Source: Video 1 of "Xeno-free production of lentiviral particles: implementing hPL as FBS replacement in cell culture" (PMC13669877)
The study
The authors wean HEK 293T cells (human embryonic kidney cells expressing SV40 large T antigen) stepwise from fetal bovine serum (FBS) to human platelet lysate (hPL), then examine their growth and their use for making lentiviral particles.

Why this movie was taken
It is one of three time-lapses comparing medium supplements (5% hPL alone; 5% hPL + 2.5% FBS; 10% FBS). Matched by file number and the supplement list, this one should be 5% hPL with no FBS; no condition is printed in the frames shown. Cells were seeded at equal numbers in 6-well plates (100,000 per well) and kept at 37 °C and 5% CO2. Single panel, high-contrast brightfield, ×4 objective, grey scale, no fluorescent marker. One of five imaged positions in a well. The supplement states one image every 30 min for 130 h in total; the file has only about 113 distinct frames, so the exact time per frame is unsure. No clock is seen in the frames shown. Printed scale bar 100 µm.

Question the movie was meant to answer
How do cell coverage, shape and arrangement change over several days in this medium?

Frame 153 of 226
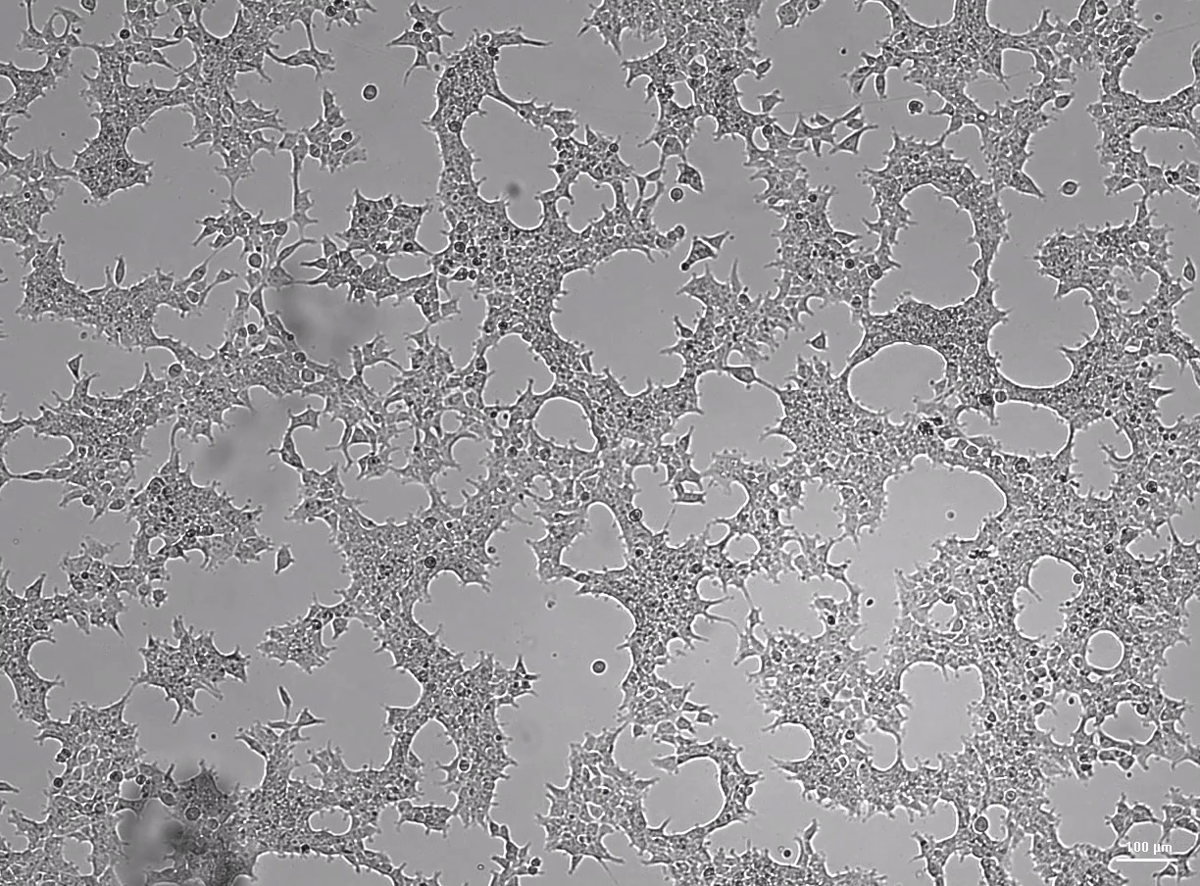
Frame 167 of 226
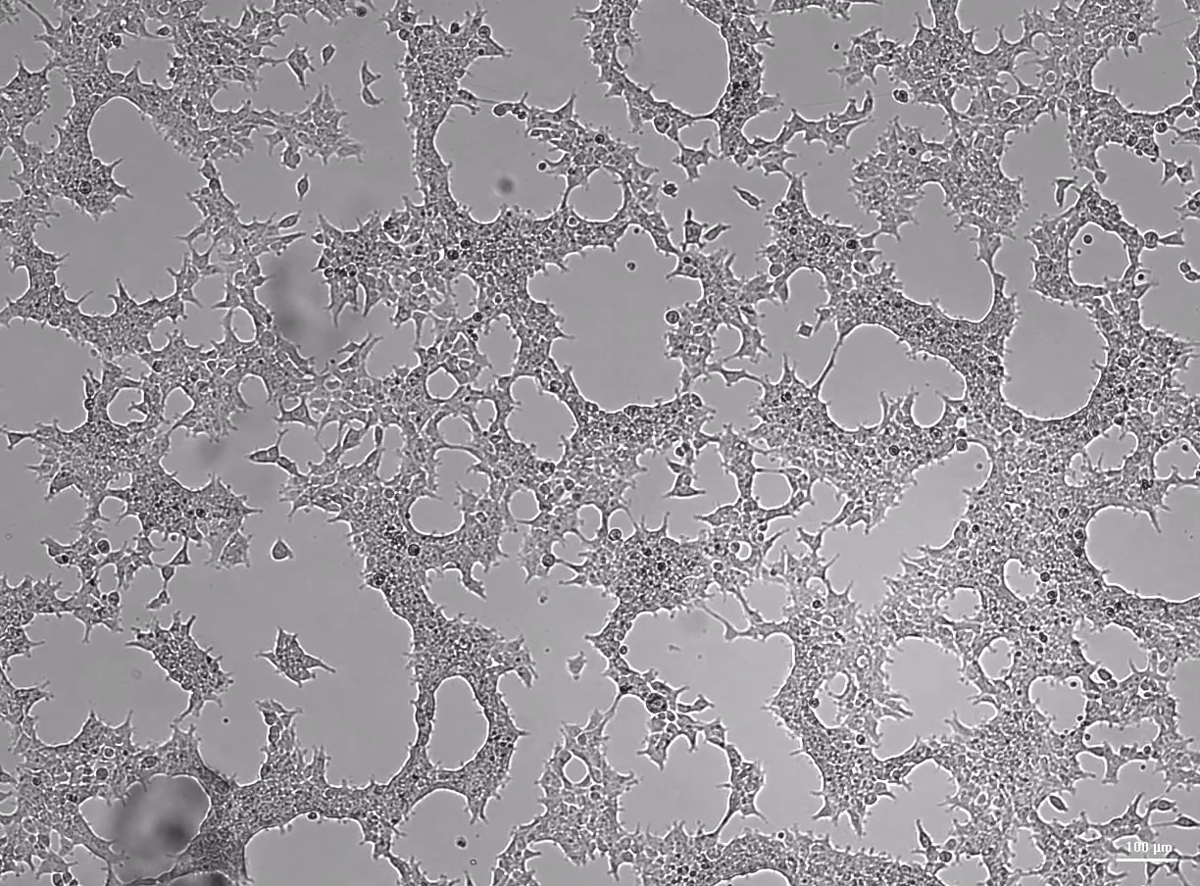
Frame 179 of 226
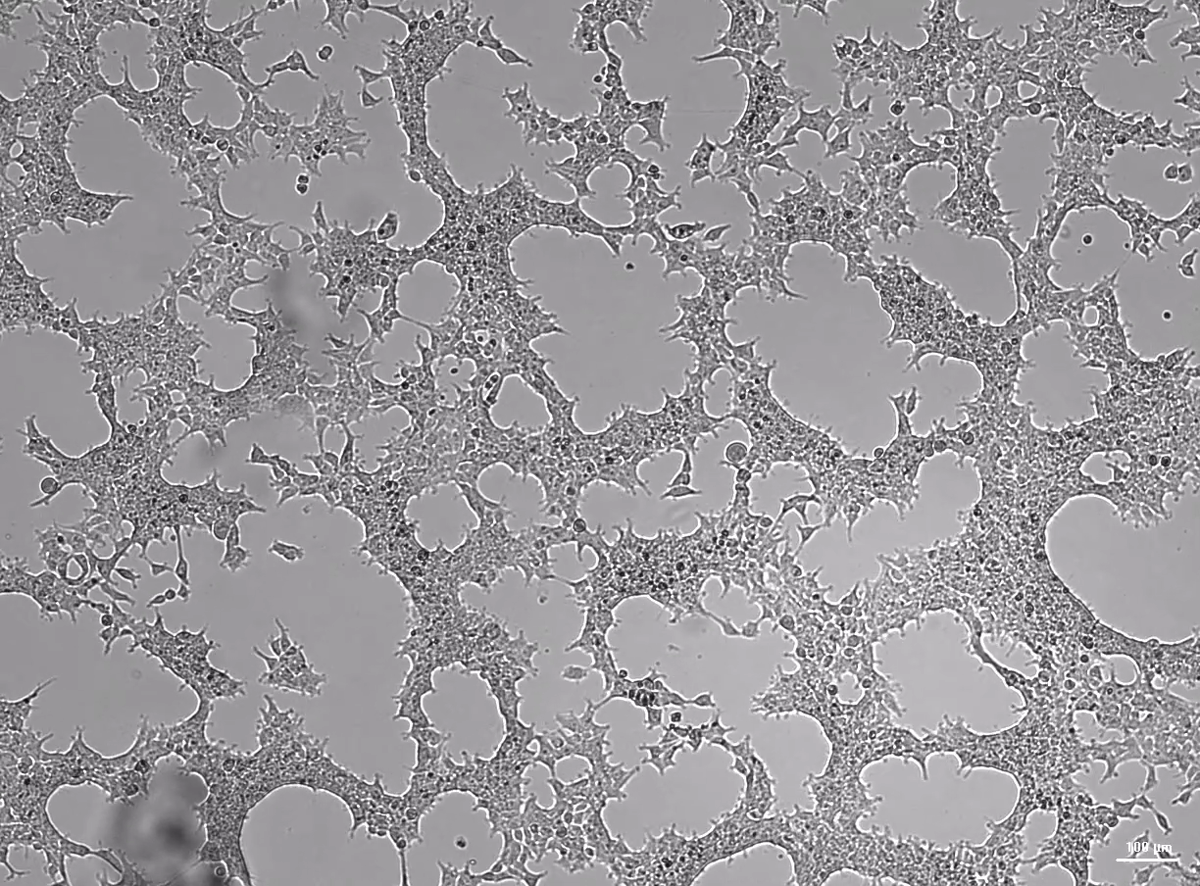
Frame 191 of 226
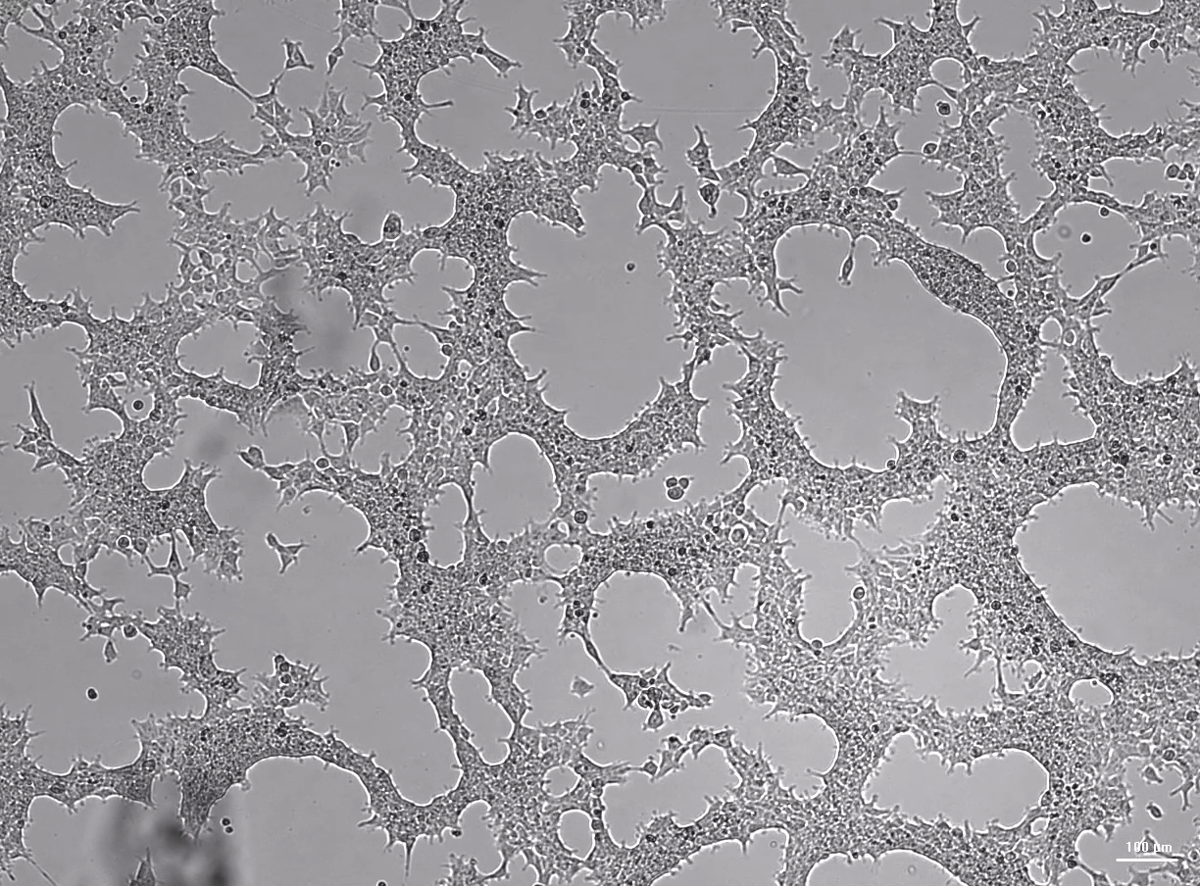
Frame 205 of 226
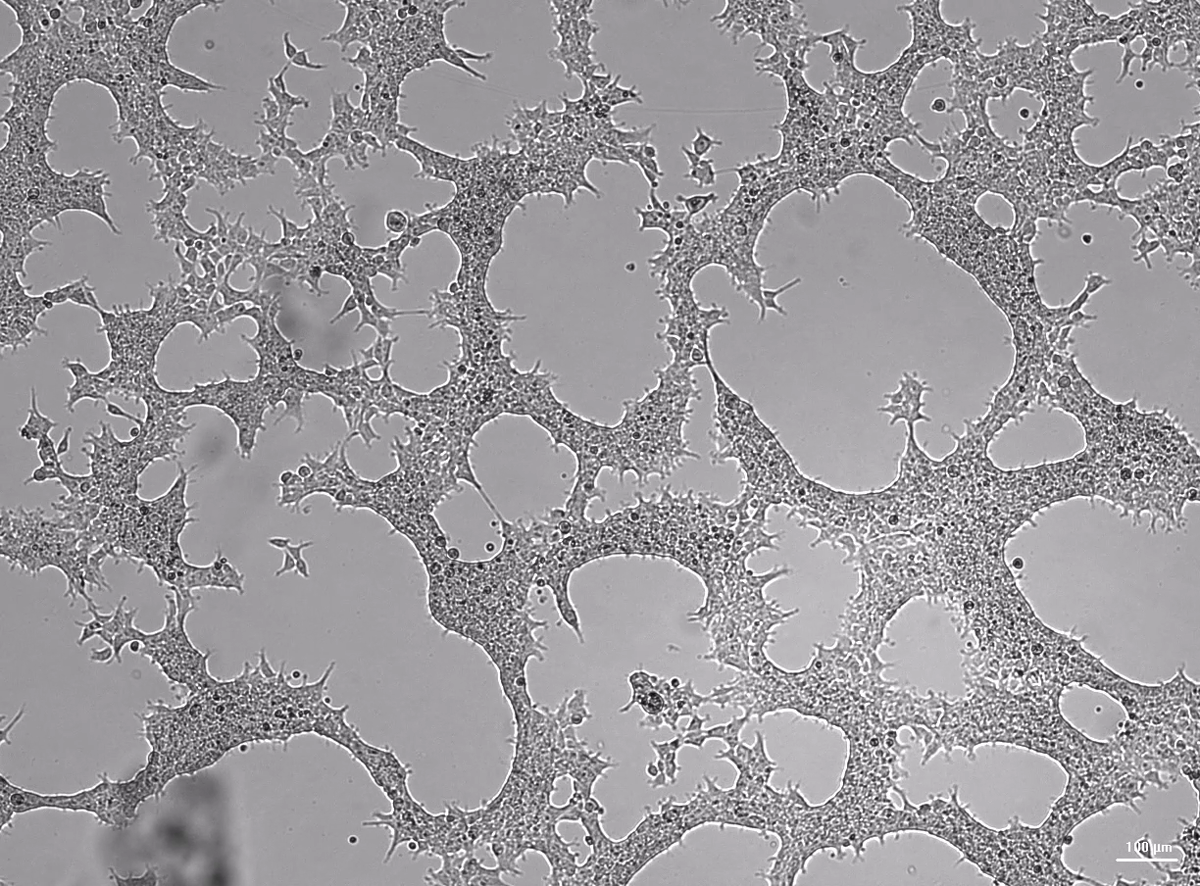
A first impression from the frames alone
A subconfluent HEK 293T network expands, peaks, then retracts without reaching confluence. Seen: cover climbs to about two-thirds of the field by frames 153-161, then drops to about 44% at frame 225 (values measured in my earlier notes). Strands become darker and finer-grained, and the gaps hold only a few loose bodies. Established: tissues on a substrate can dewet when cell-cell cohesion and contractility exceed substrate adhesion. Inference: this is mainly compaction or piling up, with growth continuing or stalling inside the strands. It matters practically because cover read at one late time would underestimate cell number, or miss a loss of anchorage, in FBS-free medium. Per my notes, neither companion movie ends this way. Death, detachment and a local effect in a single well remain possible.

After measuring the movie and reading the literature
FBS-free kidney cell network pulls back, not dies
In the one movie of human kidney cells grown without calf serum, the cells first spread over about two-thirds of the field, then their sheet draws together into denser, darker cords, so covered area falls by a third with no build-up of loose cells.

Not testable here: force, adhesion, thickness and cell number. Everything below concerns one movie of one field.

HEK 293T cells in 5% platelet lysate without calf serum build a branching network. Cover, measured from local texture, climbs to 0.66 at frame 157 and falls to 0.44 at frame 225. The fall appears at 4 of 4 thresholds and in 4 of 4 quadrants. The first reader's observation is right, though field-wide. Duplicate frames and the jump near frame 34 do not touch it.

What removes the cover? If cells floated off, the strands left behind need not converge. I tracked fine texture inside strands. Tissue converges in 12 of 12 steps from frame 201, by 2.8% of area per distinct frame on average, against a cover loss of 2.6%. The method recovers an imposed shrink, reverses with time, and reads near zero in 8 of 8 companion steps. Loose round bodies in the gaps do not increase, 10 at frame 153 and 10 at 225. Gaps round up, merge and enlarge.

Some results go against a neat account. Steps do not agree one by one; in a six-step subset, motion explains about three-quarters of the loss. Earlier, at frames 177 and 193, contraction exceeds the cover loss. Only 42-71% of windows could be matched. Strands darken, and summed darkening rises by about a quarter while cover falls, but S2 also darkens in sum as it grows, so this does not prove thickening.

Two stranded groups stay spread on bare surface. That hints that single-cell anchorage persists while the connected network contracts, but two examples are few. Shrinkage of connected cells would give the same convergence, and I cannot separate it from collective pulling.

Companions with 2.5% or 10% FBS fill to about 96% and over 99% without retracting; each is one field.

The source paper already reports the main result: a peak of 81.6% at 112.5 h, then a decline 'not due to cell death but observable by cell shrinkage', with gaps between clusters abolished by 2.5% FBS. Its figures could not be opened; the supplement adds only captions and settings. Smooth muscle sheets retract by active dewetting, and a lung line in platelet lysate shows a similar gapped look.

What remains new is small: a motion measurement and body count that back the authors' 'not death', and an untested tissue-scale alternative to shrinkage. Late confluence in this medium is probably a poor proxy for cell number; a nuclear label with confocal thickness and a myosin inhibitor would settle it.

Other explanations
(1) Authors' reading, shrinkage of cells without death. FOR: they state it; fine-to-coarse texture ratio rises 1.72 to 2.04. AGAINST as the whole account: rounded, merging gaps, and stranded cells that stay spread (2 examples). Shrinkage of connected cells and collective pulling give the same divergence, so no test here separates them. About 0.35 as main driver.
(2) Death or detachment. AGAINST: loose bodies do not increase (5-10 per frame), motion accounts for about three-quarters to all of the loss, summed darkening rises. Dead cells out of focus or swept away are not excluded. About 0.08.
(3) Artefact of focus, segmentation or splice. AGAINST: 4 of 4 thresholds, plain by eye, no splice in the window. About 0.01.
(4) Effect local to this field or well. AGAINST: 4 of 4 quadrants; the paper's averages decline. About 0.05.
(5) Trigger is crowding or spent medium and not missing FBS itself. Companions pass this cover without retracting, against cover alone; true cell number and nutrients unmeasured. Open.

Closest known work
Nearest: PMC13669877 (opened; source): same movie, same rise and decline, attributed to shrinkage without death. Left as new: only the motion measurement and loose-body count.
PMC10008632 (opened): smooth muscle sheets open holes and retract to 3D clusters, modelled as fracture and active dewetting, slowed by blebbistatin. Same: hole growth, tissue retraction, PIV. Differs: cell type, dense start, clusters tear off.
PMC13212309 (opened by passages): HCC827 lung cells in 10% HPL form gaps between clusters, stretched cells, thicker edges; HEK293T TGF-beta reporter 5-fold higher in HPL. The passages read show no late fall of cover; A549 and H1299 did not change.
Not opened, abstract or listing only: PMC8514103 (HRAS epithelium compacts), PMC13469578 (hole model), PMC9485887 (serum-free HEK293). Douezan 2012 and Perez-Gonzalez 2019 seen only as references. Faussner 2022, Delabie 2026 and Kolesnikova 2026, cited by the source for similar changes, were not found.

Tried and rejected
A slow segmentation script gave no output (replaced). Small-window matching with strict neighbours left 0-5 points per step, some positive; replaced by local affine fits. Spot counts per area failed as cell density: about 112-117 per 10,000 px at all main-movie times. Divergence at early main frames is noisy and of both signs (SE about 0.01), so onset before frame 177 cannot be dated. I dropped the claim that darkening is special to retraction, because S2 darkens in sum while growing and late companions have too little gap for a background. Isolated-cell size over time rests on 2-6 objects per frame, too few to test shrinkage.

